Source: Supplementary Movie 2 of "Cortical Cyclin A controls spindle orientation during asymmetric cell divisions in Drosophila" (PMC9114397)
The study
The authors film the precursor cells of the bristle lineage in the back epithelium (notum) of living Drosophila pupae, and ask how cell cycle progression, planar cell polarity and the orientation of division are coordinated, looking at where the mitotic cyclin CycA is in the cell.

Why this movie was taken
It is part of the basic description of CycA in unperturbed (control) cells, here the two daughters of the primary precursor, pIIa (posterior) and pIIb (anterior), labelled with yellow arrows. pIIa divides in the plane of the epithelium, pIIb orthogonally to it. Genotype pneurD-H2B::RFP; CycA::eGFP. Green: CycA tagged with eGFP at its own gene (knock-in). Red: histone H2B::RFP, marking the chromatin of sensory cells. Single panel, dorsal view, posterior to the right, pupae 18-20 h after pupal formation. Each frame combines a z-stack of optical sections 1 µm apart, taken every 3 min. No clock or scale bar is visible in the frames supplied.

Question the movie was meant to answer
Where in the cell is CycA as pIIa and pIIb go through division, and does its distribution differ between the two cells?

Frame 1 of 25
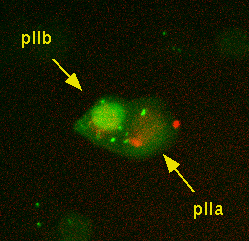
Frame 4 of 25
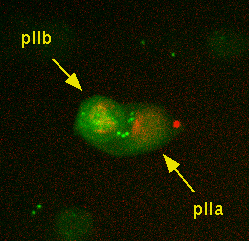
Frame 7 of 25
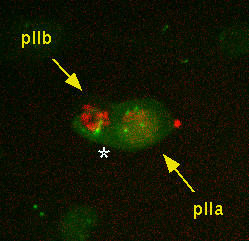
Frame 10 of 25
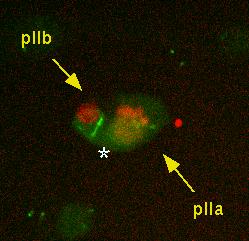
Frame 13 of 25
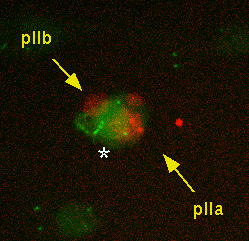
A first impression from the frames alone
A CycA-edged triangle is already at the anterior tip while pIIb still has nuclear CycA. Seen: in frames 1-2 thin CycA edges surround a small dark gap at the anterior tip. At that time pIIb's nucleus is full of CycA. When pIIb empties (frame 8), a polygon outline lies in nearly the same place, although the field hardly drifts. The outline may therefore predate pIIb's mitosis and be hidden by pIIb's signal in frames 3-7. Inference: either pIIb has a weak cortical CycA pool of its own in late G2/prophase, or a thin sheet of pIIa already wraps around pIIb's tip. The first would weaken the conclusion that only pIIa has cortical CycA. The second would mean the pool marks a wrapped contact with the sister. The earlier notes and summary treat cortical signal as starting only at 15-18 min. A cytoplasmic rim around a vacuole or a fold in the projection could look similar.

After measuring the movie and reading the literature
Early cyclin outline probably belongs to sister cell
In one pair of fly bristle precursors, a faint cyclin A outline at the front tip is seen before the front cell divides, and a similar outline there later outlasts that cell's own cyclin, so it probably belongs to the rear sister leaning over it, though the early part cannot be assigned for certain.

This rests on one pair, and two needed tests could not be run: optical sections or a membrane marker to assign the early edges, and a second pair. None of five other movies opened contains one.

Before pIIb divides, its nucleus is full of Cyclin A, yet a separate small triangle with bright sides and a darker centre lies at the anterior tip. It is real. Compared with matched profiles around the rest of the pair, the tip edge is stronger than all 91, 105 and 97 controls in frames 2, 3 and 6; in frame 1 about 4% of controls are as strong. It is swamped while pIIb rounds up in frames 4-5. The later polygon has its ridge and hole within a few pixels of the early ones, but the template match is only moderate in frames 1-2 (r 0.46-0.53) and absent in frame 3 (0.04). That early and late outlines are one structure is inferred.

Whose is it? The two cells lose CycA at different times. pIIb's body reaches background by frames 7-8, and so does the hole, but the tip outline persists in all seven informative frames, 7-13, and ends when pIIa empties in frames 19-20. pIIa then rounds up with its anterior limit at the old tip while its posterior end retracts. The simplest reading is pIIa's apical end leaning over or beside pIIb, with the crescent as its bright posterior side. For frames 1-3 thin pIIb cytoplasm around a vacuole is a fair rival, and a pIIb cortical pool is not strictly excluded.

The first reader's wrapped-sister idea is therefore partly supported: pIIa is at the tip later on, but full enclosure is not shown. One sector of the ring is almost at background in frames 7-10.

The source paper largely contains the geometry. Supplementary Figure 1e rotates this pair and shows the crescent and an unmentioned anterior edge above pIIb's chromatin; its cartoons draw pIIa's apical dome overlapping pIIb and apical dots on pIIa while pIIb is in prophase. Its legend says no cortical CycA is detected in pIIb prophase, and the control pIIb in Fig. 5h has no CycA rim. Our reading leaves that intact, and we do not find support for a challenge to it. What remains new is small: an outline visible at the tip before pIIb's mitosis. Late-G2 cortical CycA is known in pI. What places CycA on these edges is untested.

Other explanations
1. pIIb cytoplasm thinned around a vacuole, or a projection fold, unrelated to the later polygon (about 25% for frames 1-3). For: pIIb is full of CycA then, the gap is not empty (67-87 against background 16), the early template match is moderate. Against: same place as the later ridge and hole; an edge is there in frame 6.
2. A cortical CycA pool of pIIb's own (about 12%). For: ownership in frames 1-3 cannot be read, and a pIIb cortex spared from degradation is not strictly excluded later. Against: 7 of 7 informative frames keep tip signal with pIIb's body at background; signal ends with pIIa's; the paper reports no cortical CycA in pIIb prophase, and the one fixed control pIIb shown in Fig. 5h has no CycA rim.
3. Compression, drift or edge artefact (about 3%). For: frame 1 alone is not beyond all control profiles. Against: frames 2, 3 and 6 exceed 91, 105 and 97 of as many control profiles.

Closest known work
Nearest, opened: PMC9114397 (source). Same movie; pIIa's apical CycA, tilted apex and early dots are drawn. Left as new: an outline visible at the tip before pIIb's mitosis and the persistence of the anterior edges.
PMC12084343 (opened, keyword passages): cortical CycA with Meru in late G2 of SOPs; in pI, no pIIa passage returned.
PMC5493435 (opened, passages): Meru apical-posterior in interphase pI; not CycA, not this pair.
PMC8516416 (opened, passages): Notch/Baz at the pIIa-pIIb apical interface; no CycA or wrapping in the passages returned.
PMC2409322 (opened, passages): later wrapping by shaft and socket cells; different stage.
Searches 18, 19, 21-23, 30 and 31 gave no title or abstract on pIIa's apex enclosing pIIb at this stage; papers outside open PMC were not reachable.

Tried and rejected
PIIa's crescent already present in frame 1: a streak near x 97, y 136 lies near its later lower end (band-pass 37 against 75-118 in frames 6-12), but the maximum moves to the nuclear rim in frames 2-3 and it could be a centrosome; not claimed. Full encirclement of pIIb by pIIa: the ring is nearly open in one sector in frames 7-10. Posterior limit of 164 in early frames: a mask limit, withdrawn. Edge intensity assigned to one cell in frames 1-5: rejected, projection rule not stated. Movies 1, 3, 4, 6, 7 as replicates: pI, epithelial or pIIIb divisions. Raw sections are not available.

